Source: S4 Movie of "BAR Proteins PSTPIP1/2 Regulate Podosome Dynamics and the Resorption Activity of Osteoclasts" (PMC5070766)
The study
The authors examine what PSTPIP1 and PSTPIP2, two related membrane-scaffolding proteins, and their binding partners do in podosomes (small F-actin-rich adhesion structures) and in sealing zones (compact belts of podosomes) of osteoclasts.

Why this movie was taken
It is one of three two-colour movies used to follow proteins and lipid at podosomes over time. The cells are osteoclasts differentiated with RANKL from mouse Raw264.7 cells and grown on glass, where podosomes form but do not pack into sealing zones. They were transfected to express GFP-PSTPIP1 (green by its tag) and the mRFP-tagged actin-binding domain of ezrin, which labels F-actin (red by its tag). No knockdown or drug is mentioned. Single panel. The methods give TIRF imaging of podosomes, one frame every 2 s for 5 min, but this file has only about 85 frames, so its real duration is unsure. No clock or scale bar is given.

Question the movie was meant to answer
Where and when is PSTPIP1 found relative to F-actin at podosomes?

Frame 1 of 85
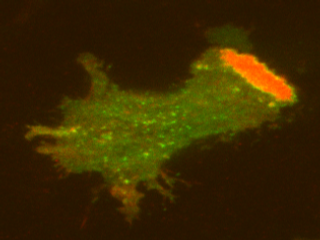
This osteoclast, a macrophage-lineage cell that resorbs bone, grips the glass through podosomes. From other work, each podosome has an Arp2/3-built actin core, which pushes on the membrane, inside a looser actin cloud with integrins and adaptors. Cores turn over within minutes, so clusters can be rebuilt as the cell moves; on bone they pack into the sealing zone that confines acid and proteases. PSTPIP1 is an F-BAR protein that binds curved membrane. Its SH3 domain binds actin regulators such as WASP, while its coiled-coil region binds the phosphatase PTP-PEST (PMC3048314). It could therefore help start, shape or dismantle podosomes, and the movie asks where and when it joins the actin.

The cell is already polarised. F-actin is concentrated in one dense band along one end, probably closely packed podosomes, though saturation hides individual cores and dense lamellipodial actin is not excluded. PSTPIP1 peaks along both edges of the band, most strongly on the inner one; inside, it falls to a level only modestly above the cell body. Paxillin similarly flanks both sides of dense actin belts in osteoclasts on glass (PMC1779809). Elsewhere PSTPIP1 spreads across the ventral membrane and gathers in small puncta, many with little F-actin, perhaps endocytic or membrane-bound assemblies. A few spots beside the band carry both markers and may be small podosomes. Narrow extensions at the opposite end could be retracting tails, but direction of travel needs later frames.

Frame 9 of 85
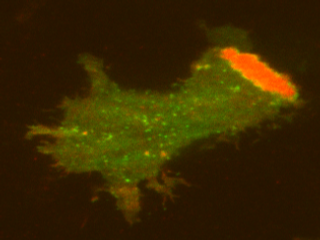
The osteoclast starts to move its actin band outward while small actin structures assemble and disappear elsewhere on the ventral membrane. Along most of the band the outer front advances by about a tenth of the band's width and the inner flank recedes by a similar amount, while the rest of the cell outline barely moves. The band therefore probably lies at a leading edge. Its PSTPIP1 fringe moves with it.

Near the cell margin opposite the band, two sites gain F-actin over several frames. One already carried a PSTPIP1 punctum, and its signal shifts from PSTPIP1-rich to actin-rich; at the other, both markers rise together. Another actin spot strengthens at the base of a narrow extension. PSTPIP1 may therefore be present first at some sites, with its SH3 partner WASP then driving Arp2/3 actin assembly. These could be nascent podosomes or short actin bursts at endocytic sites; how long they last should help separate the two.

The reverse happens beside the band, where two adjoining mixed spots lose most of their actin and less of their PSTPIP1, so such assemblies are short-lived. Most PSTPIP1 puncta still lack obvious actin, so PSTPIP1 clustering alone probably does not suffice.

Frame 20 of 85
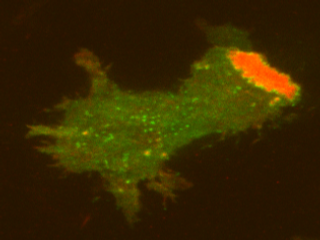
The osteoclast keeps advancing its actin band. The outer front moves out along nearly its whole length, by now about a sixth of the band's width in total, while most of the inner flank almost holds its place. The end nearest the broad cell body edge loses its tip, and the flanks become more scalloped, as if podosomes are being added at the front and dismantled unevenly elsewhere. In migrating myeloid cells, including osteoclasts, new podosomes form at the front of a cluster while those at its back disassemble (PMC3037472). PSTPIP1 still lines this changing border and is weaker inside.

Just inside the end opposite the lost tip, the site whose spots had faded rebuilds into a brighter, actin-rich cluster. In one half, PSTPIP1 had stayed while actin dipped, so it was present before the new actin; in the other, both markers return together.

The two earlier spots near the far margin persist; one keeps most of its actin, while the other loses some actin and gains a little PSTPIP1. Lasting this long makes brief endocytic bursts less likely, though the uncertain frame interval limits that. One narrow extension broadens and pushes outward as its tip gains F-actin, so it is not simply a retracting tail.

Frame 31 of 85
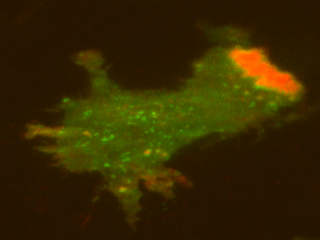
The osteoclast now dismantles the small actin cluster just inside one end of the band, and the two markers leave out of step. F-actin drops over the first few frames. PSTPIP1 holds on longer, then fades from one half of the cluster and remains in the other as a weaker, PSTPIP1-rich patch. PSTPIP1 can therefore outlast the actin as well as precede it, which fits binding to the surrounding membrane rather than to the actin itself. Recruiting PTP-PEST to promote disassembly is one possible role, but this movie cannot test it.

Nearby, two spots carrying both markers emerge just inside the band, so assembly and loss run side by side. At one, faint actin shows before PSTPIP1 joins, so PSTPIP1 does not always come first.

The band itself makes its fastest advance so far. Its outer front and inner flank both move outward by a similar amount, so the band travels rather than only changing shape. A notch in the outer flank and a step in the inner flank are places where the movement lags. PSTPIP1 still borders much of it.

The far-margin actin spots persist, favouring podosome-like structures, and a third mixed spot forms between them. Nearby protrusions gain F-actin, so that side is still actively remodelling.

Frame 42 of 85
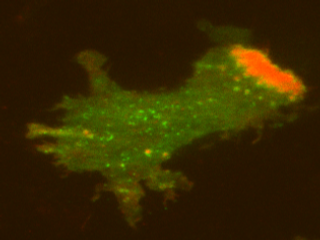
The osteoclast builds a loose row of small PSTPIP1 and actin assemblies just inside its band while the band continues outward. Two spots here strengthen and persist. One carries both markers, peaks midway and then declines in both; its neighbour stays PSTPIP1-rich, so PSTPIP1 does not always give way quickly to strong actin. A newer spot against the receding inner flank begins as actin with almost no PSTPIP1, which rises only later and weakly. It was either shed from the band or assembled beside it, and it shows that PSTPIP1 accumulation need not come before actin.

The outer front and inner flank both shift outward again, more slowly than before. The front has now advanced about a third of the band's starting width, and the lagging notch has partly filled. This fits podosome addition at the leading edge balanced by loss behind.

Further back, PSTPIP1 puncta line up into a thin streak running inward from the cell edge, perhaps along a membrane fold.

At the far margin, two actin spots persist and sharpen, with PSTPIP1 offset to one side of the brightest, supporting a place beside the core. The third mixed spot loses its actin and leaves weak PSTPIP1. The nearby protrusions lose F-actin relative to PSTPIP1, so their earlier actin gain was transient.

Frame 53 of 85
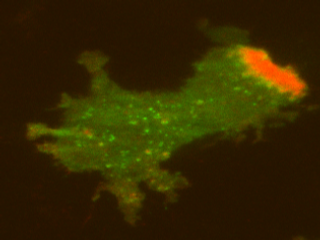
The osteoclast removes actin along the band's inner flank at about the pace at which its outer front still advances, so the band keeps moving outward. Loss exceeds gain mainly toward the end nearest the broad cell body edge, where the band narrows and shortens. A mixed border richer in PSTPIP1 is left where dense actin had been. PSTPIP1 thus again outlasts the strongest actin, probably held on membrane around dismantling podosomes. The mRFP signal has dimmed over the whole ventral membrane by nearly a third since the start, probably by bleaching, while GFP is steady. This tilts every spot toward PSTPIP1, but does not explain the movement of both flanks or such uneven loss. The outer flank also shows a PSTPIP1-lined notch where the front lags.

Inside the band, the actin-rich spot against the flank disappears early, while the row of mixed spots shrinks to weaker, PSTPIP1-rich puncta. At the far margin, the brightest actin spot fades gradually, and the actin at the base of the narrow extension brightens briefly before declining. The PSTPIP1 streak soon breaks into separate puncta, making a stable membrane fold less likely.

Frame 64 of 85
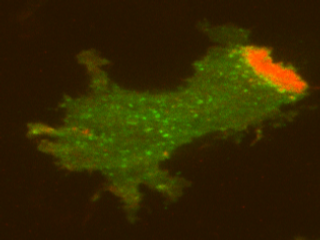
The osteoclast clears the mixed border left along the band's inner flank, and PSTPIP1 there breaks up into small puncta, a few still carrying actin. Slightly sharper focus may help resolve them. This fits PSTPIP1 persisting on membrane where podosomes have been dismantled, although some mixed spots could be new assemblies. The dense actin keeps receding on this inner side while the outer front creeps forward, except in the notch, which deepens as the margin on either side moves past it. The front has now advanced by about half of the band's starting width, and the inner flank by a similar distance, so the whole band is being renewed outward. At the opposite tip, a small mixed spot separates from the band.

Near the base of the broad protrusions, one of two long-lived mixed spots loses its actin while its PSTPIP1 punctum stays about as bright as before. Its neighbour at the cell edge stays actin-rich, so each assembly turns over on its own schedule. The actin spot at the narrow extension's base persists despite its earlier dip, and late on the extension itself gains F-actin, as if protrusion is restarting locally.

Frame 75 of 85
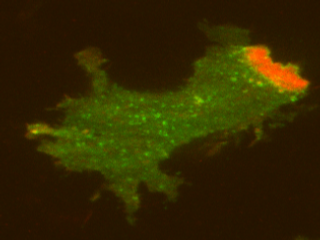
The osteoclast continues to move its actin band outward, more slowly than at first. Dense actin recedes slightly on the inner flank, while beyond the notch the outer flank pushes out a small lobe. Both markers enter the lobe together, with the PSTPIP1-rich edge lying just outside the dense actin. PSTPIP1 therefore marks the outer rim of this growing region, but the movie does not show it arriving there first.

Along the inner flank, a few mixed spots become brighter and more distinct late in the interval, so this zone is not simply clearing; some are probably new or regrowing podosomes. The spot that separated from the band's tip instead loses part of its actin and becomes PSTPIP1-rich. The long-lived actin spot near the broad protrusions also loses most of its actin while PSTPIP1 stays, and the one at the narrow extension's base fades. PSTPIP1 outlasting actin is thus repeated at separate sites.

Farther into the cell body, PSTPIP1 puncta gather into a cluster that then gains actin, a possible early assembly. The narrow extension's tip keeps both markers, while faint actin-containing processes appear along the cell edge.

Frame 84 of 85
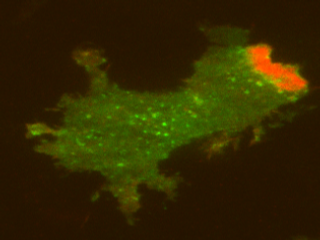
The osteoclast's leading front now almost pauses. The outer lobe, already filled with F-actin, neither grows nor gains clear actin, and PSTPIP1 remains as a thin fringe outside it. The inner flank also hardly moves, apart from a little loss toward the end nearest the broad cell body edge. Addition at the front and loss behind thus slow together, which suggests, but does not prove, that the two are coupled.

Just inside the band, the mixed spots carry clear actin midway and then diverge. One fades in both markers; the other loses actin while the PSTPIP1 partly around it brightens, so PSTPIP1 outlasts actin at some sites but not all.

The PSTPIP1 cluster deeper in the cell body does build actin, reaching about as much as the mixed spots beside the band, and then loses most of it within a few frames. About half of its PSTPIP1 remains. It was therefore a short-lived mixed assembly, consistent with my earlier suggestion, though not a proven podosome. Elsewhere, processes along the cell edge gain both markers, and one broad protrusion gains actin, so peripheral remodelling continues.

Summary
The osteoclast grips glass with actin-rich podosomes. Other work shows that their cores turn over within minutes, which lets the cell rebuild its adhesions. Here, most F-actin stays in one dense band, probably packed podosomes, fringed by PSTPIP1. At 2 s per frame the movie would last about 2.8 min; if these frames span the full 5 min, about 3.5 s per frame. So I give frame numbers.

The band lies at an advancing cell edge. From frame 1 to about 75 its outer front moves out by about half of the band's starting width, fastest before frame 42, and its inner flank recedes by a similar distance; both nearly stop by 84. Meanwhile the end near the broad cell body edge is lost, and the rest of the cell stays largely in place. This fits podosome addition at the front and loss behind, as described in migrating myeloid cells (PMC3037472). A small cluster inside one end is rebuilt (9–20) and dismantled (20–31), and a lobe grows on the outer flank (64–75).

At the far margin, two actin spots appear by frame 9 and persist. One has lost its actin by 64 and the other by 84. Many PSTPIP1 puncta never gain obvious actin.

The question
The movie answers this partly. PSTPIP1 lies mainly beside or around dense F-actin: along both edges of the band, usually strongest on the receding inner one, at a lower level inside, and offset from a far-margin actin spot (42). Its timing varies. It is present before actin at a far-margin spot (1–9) and in half of the rebuilt cluster (9–20). It rises with actin at the other far-margin spot and the outer lobe. It follows actin at a spot beside the inner flank (37–45). Outlasting actin is more consistent, at the cluster (20–31), the inner flank (42–64) and both far-margin spots, although one spot fades in both markers (75–84). This fits membrane association around podosomes during assembly and disassembly. The mRFP signal dims by nearly half over the movie, which favours late PSTPIP1-rich readings, but single spots change faster than that. Saturated actin hides single cores in the band, and the small spots are not proven podosomes. Order is not function, so roles in recruiting WASP or PTP-PEST remain untested.

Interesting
First, many PSTPIP1 puncta in the cell body stay actin-poor, yet one cluster gains actin and quickly loses it (64–84). They could be endocytic sites, or scaffolds that build actin only when an activator joins. I am confident they exist but unsure what they are. Co-imaging clathrin, dynamin and WASP, and testing an SH3 mutant, would help.

Second, the band advances while the opposite extensions stay largely in place. The cell may be stretching before its rear detaches, or spreading only at this end. The advance is clear; its link to whole-cell migration is a guess. Longer imaging, traction measurements and myosin II inhibition could test it.

Third, small mixed spots repeatedly form and fade just inside the band. They could be podosomes left behind as it advances or newly assembled nearby. Recurrence is fairly clear, origin is not. Faster, unsaturated imaging with vinculin and photoconvertible actin could show whether band actin supplies them.

